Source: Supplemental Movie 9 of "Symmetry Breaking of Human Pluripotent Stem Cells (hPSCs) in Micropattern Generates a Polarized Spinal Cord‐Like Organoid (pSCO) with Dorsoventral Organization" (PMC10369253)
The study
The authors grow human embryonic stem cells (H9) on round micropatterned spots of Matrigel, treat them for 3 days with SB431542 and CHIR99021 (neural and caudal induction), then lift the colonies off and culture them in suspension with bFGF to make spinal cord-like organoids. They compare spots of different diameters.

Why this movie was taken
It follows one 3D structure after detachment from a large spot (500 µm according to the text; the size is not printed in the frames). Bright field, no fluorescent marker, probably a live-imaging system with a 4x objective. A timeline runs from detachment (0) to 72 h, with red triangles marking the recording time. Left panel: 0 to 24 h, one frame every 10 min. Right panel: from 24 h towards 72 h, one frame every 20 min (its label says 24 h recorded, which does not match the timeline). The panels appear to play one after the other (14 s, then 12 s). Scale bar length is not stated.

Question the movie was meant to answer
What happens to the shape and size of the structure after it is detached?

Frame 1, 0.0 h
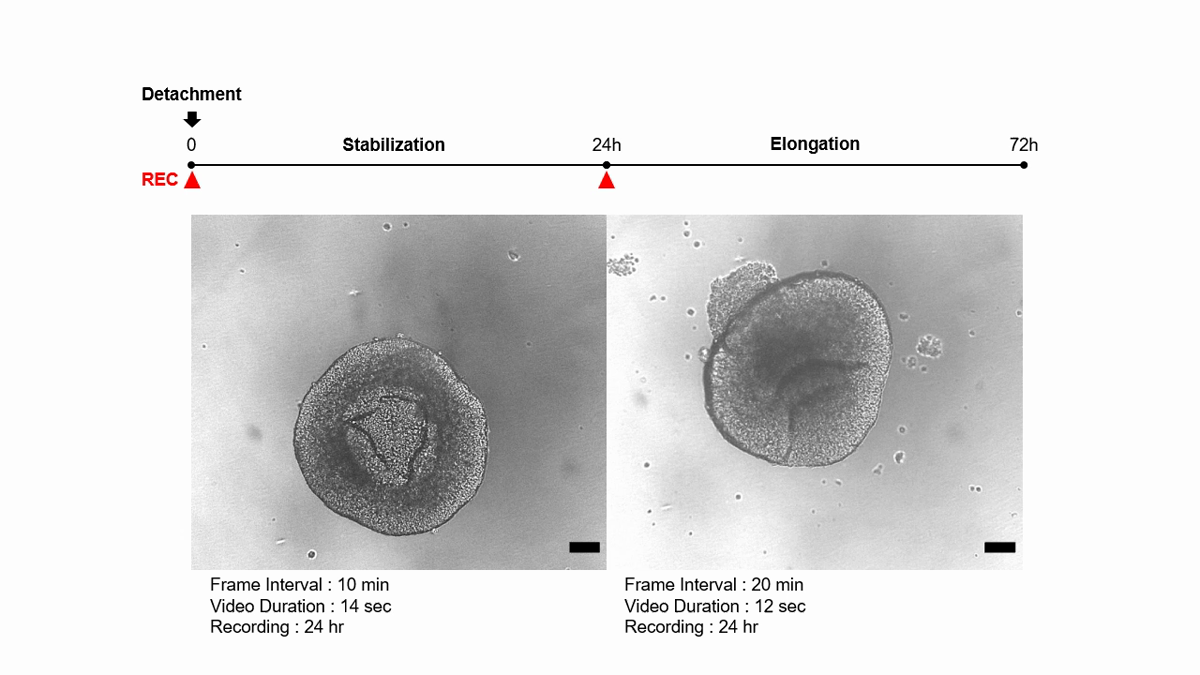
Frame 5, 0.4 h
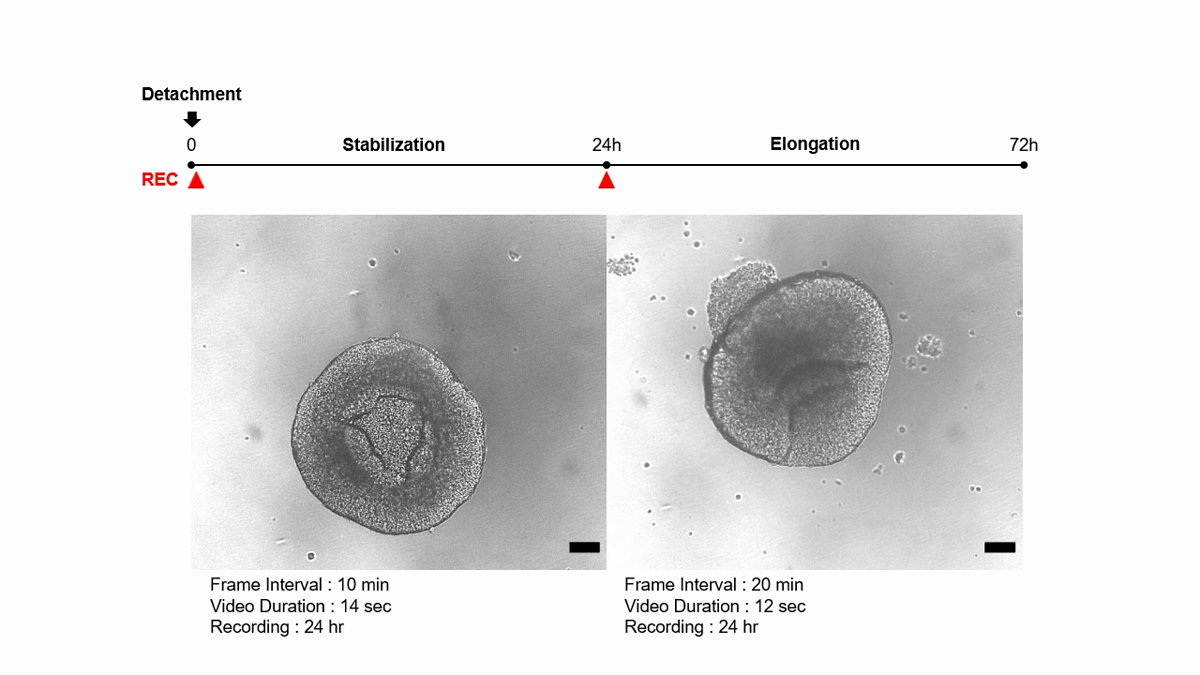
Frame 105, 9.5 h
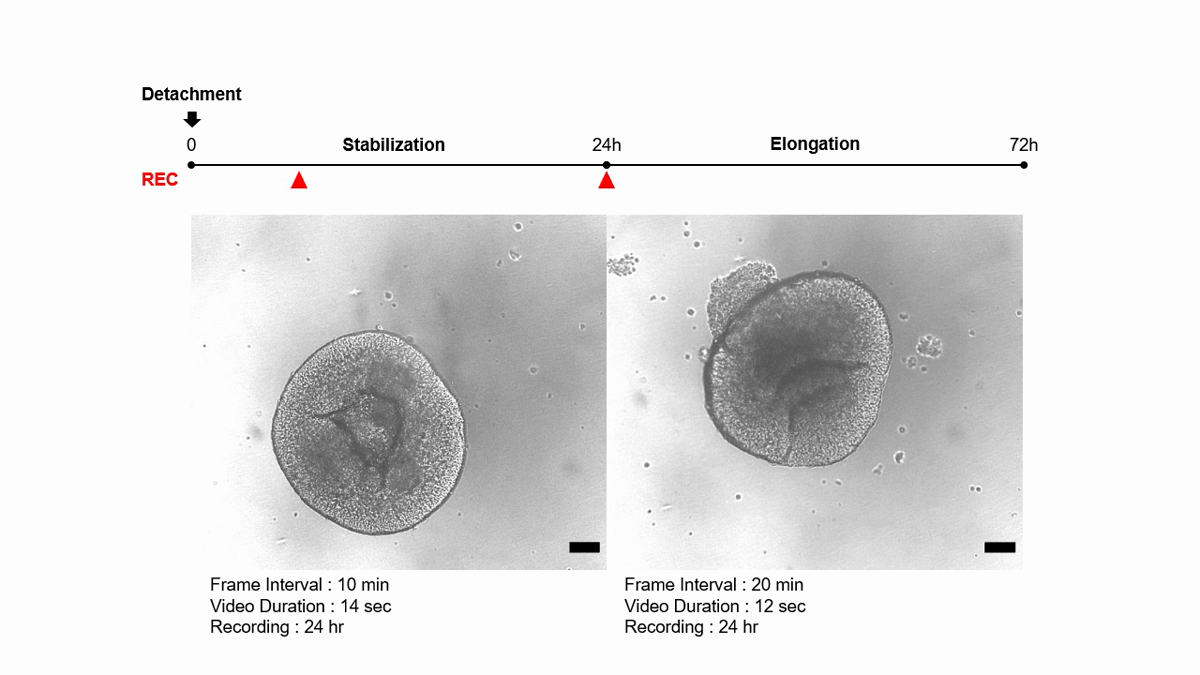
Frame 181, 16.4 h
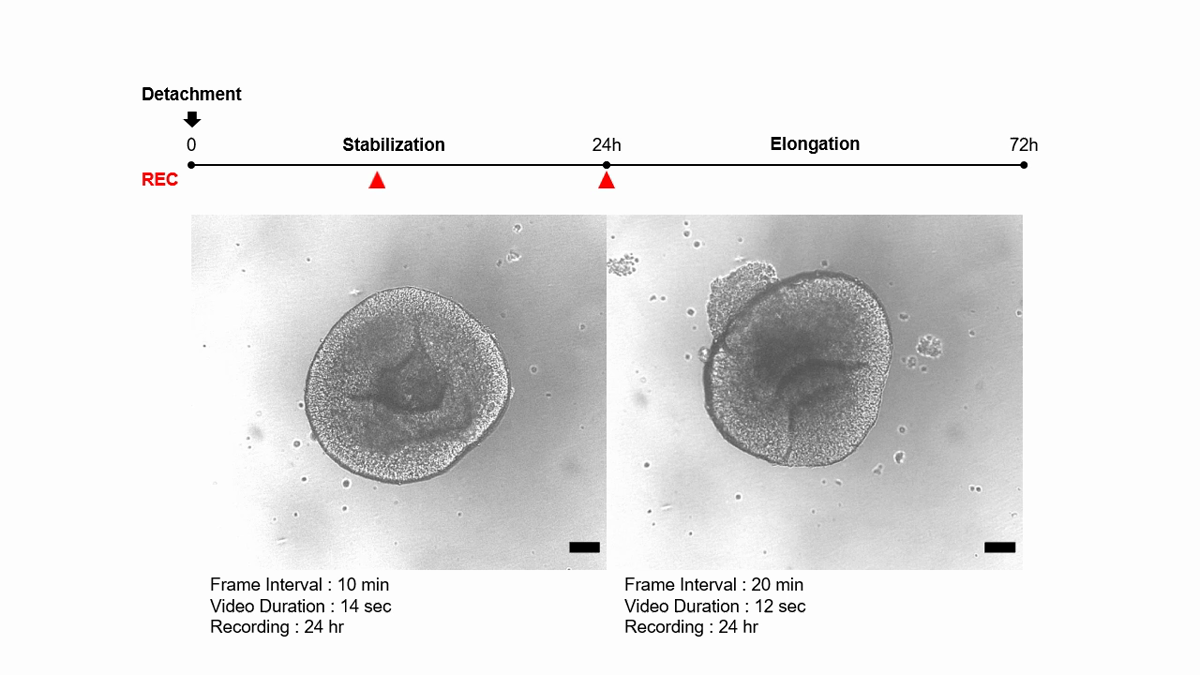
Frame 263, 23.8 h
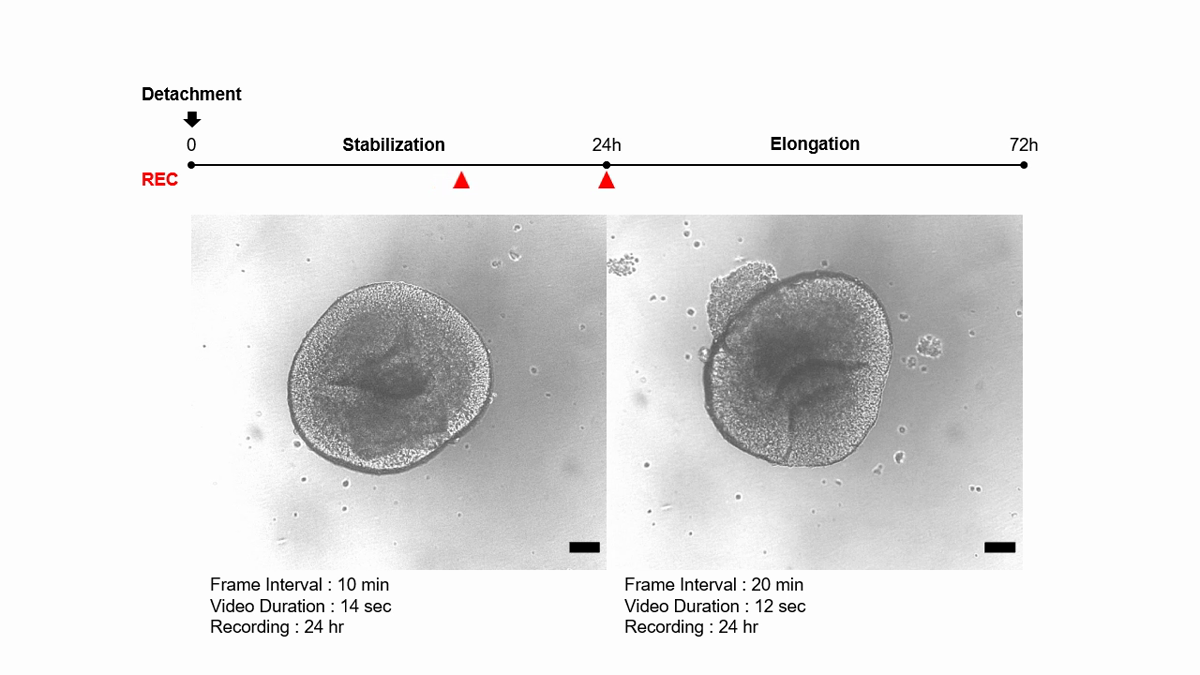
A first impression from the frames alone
The lobe may separate at a marginal dent already present at detachment. At release the outline is nearly circular except for a small dent or flattening on one arc. It stays recognisable for hours as a flat stretch of margin and moves with the creases through the quarter turn. Around frames 290-335 the dark fold line that cuts off the lobe enters from about the same arc. If the match is real, a geometric or adhesive flaw from the pattern or from lifting set the site of symmetry breaking about 20 h (movie timeline) before any outgrowth. The dent and the later fold line are visible. Their identity rests on tracking across a rotation, and cause is inference.

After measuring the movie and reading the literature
Early edge dent marks lobe's end, not centre
In the one lifted human stem-cell colony that could be followed, a shallow flat dent on the rim kept its place on the tissue for about 19 hours and one end of a later lobe came out beside it, but two similar flats gave no lobe and the lobe slid out from behind the rim rather than being cut off at the dent.

The key test, whether dents predict lobes across colonies, cannot be run: only one large colony is filmed through release, and Fig 6C shows the same one. What follows concerns 1 of 1 colony.

When this colony is lifted off its spot, its rim is nearly round but has a few flat stretches. The first reader proposed that one small dent marks, and perhaps sets, where a lobe later separates. The dent is real and its tracking holds; the account of how the lobe forms does not.

The structure turns clockwise by about 110 degrees; long-gap checks agree within about 3 degrees in 11 of 12 pairs. In the tissue's frame the dent stays at 49.6 +/- 2.0 degrees through frames 1-320, and is the flattest point of the outline in 96% of sampled frames. It is shallow: about 1% of the radius at release, almost only a flat in frames 51-130, then deeper. Two other early flats, near 203 and 314 degrees, gave no lobe by frame 403.

The lobe spans roughly 46 to 102 degrees and first appears near 61. The dent marks one end, not the centre; no early dent was found at the other end.

A straight-edged dark patch becomes visible inside the rim before outgrowth. Its edge moves outward while the rim retracts, and pale tissue appears beyond an unbroken rim. The lobe thus slides out from behind the rim. This fits the paper's statement that the extension comes from the base, though the identity of the patch is untested here.

I suggested that a patch corner sits at the dent. Measured, this is only approximate: the patch sides meet the rim zone at about 38-42 and 115-119 degrees, 8-12 degrees outside the dent and 13-17 outside the far lobe end. The side edge cannot be measured there until after frame 180, whereas the dent is present at release. That order leaves room for the first reader's cause but does not test it. A single dent falls within 6 degrees of a lobe end by chance about 7% of the time, any of three flats about 19%, and the match was picked afterwards.

The paper reports the lobe and shows the flat arc at 0 h, but the text read, Figs 2A, 6, S11 and S12, and the supplement legends say nothing of the dent or of what sets the extension's position. Limited searches found no such match. It is a single-specimen correlation and a cheap hypothesis for notched patterns, with cause untested.

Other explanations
1) First reader's cause: a flaw from pattern or lifting set the lobe site. For: the dent is there at release, before any patch edge could be measured at the rim, is the flattest spot, and the lobe first appears about 11 deg away. Against: 2 of 3 early flats gave nothing; it marks an end; the dent fades to a flat in frames 51-130; the lobe is not cut from the margin; cause untested. About 0.12.
2) Coincidence. One dent within 6 deg of either lobe end by chance about 7%; any of three flats about 19%; one dent anywhere in the lobe sector about 20% (my arithmetic). One specimen, match picked afterwards. About 0.3.
3) Tracking, shading or repeated-frame artefact: the first tracer did make a false notch in the dark upper right, but the dent survived a second tracer, direct viewing and rotation checks. Below 0.05.

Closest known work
Nearest opened: PMC10369253 (source): same specimen, lobe reported and assigned to the base; nothing found on a marginal dent or on what sets lobe position. Next opened (passages only): PMC13752376, gastruloids on laminin form several protrusions, hypothesised to start at trapped T/Bra-positive clusters around the periphery; similar idea of local sites, no pre-existing shape defect, other tissue. Abstracts only: PMC13525618 (imposed crypt shape and crypt fission), PMC5702072 and PMC11607688 (gastruloid axis without localised external cues). Left as new: in one colony, an early rim dent kept its tissue position and ended up beside one end of the lobe.

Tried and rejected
A texture-threshold mask failed. The first crop cut off the top of the panel and was redone. The gradient tracer made a false notch in frames 1-80 and the texture tracer was too loose to keep the dent; a rim-refined tracer replaced them. One registration run returned nothing and was rewritten. Annulus darkness as an early predictor of the lobe sector went against the idea: before about frame 160 that sector was bright, with uneven lighting a likely confound. The test that patch corners meet the rim exactly at the lobe ends came out only approximate, 8-17 deg outside. An apparent bulge near 149 deg is probably attached debris, so the far lobe end was taken from curvature. Other movies could not test repetition.

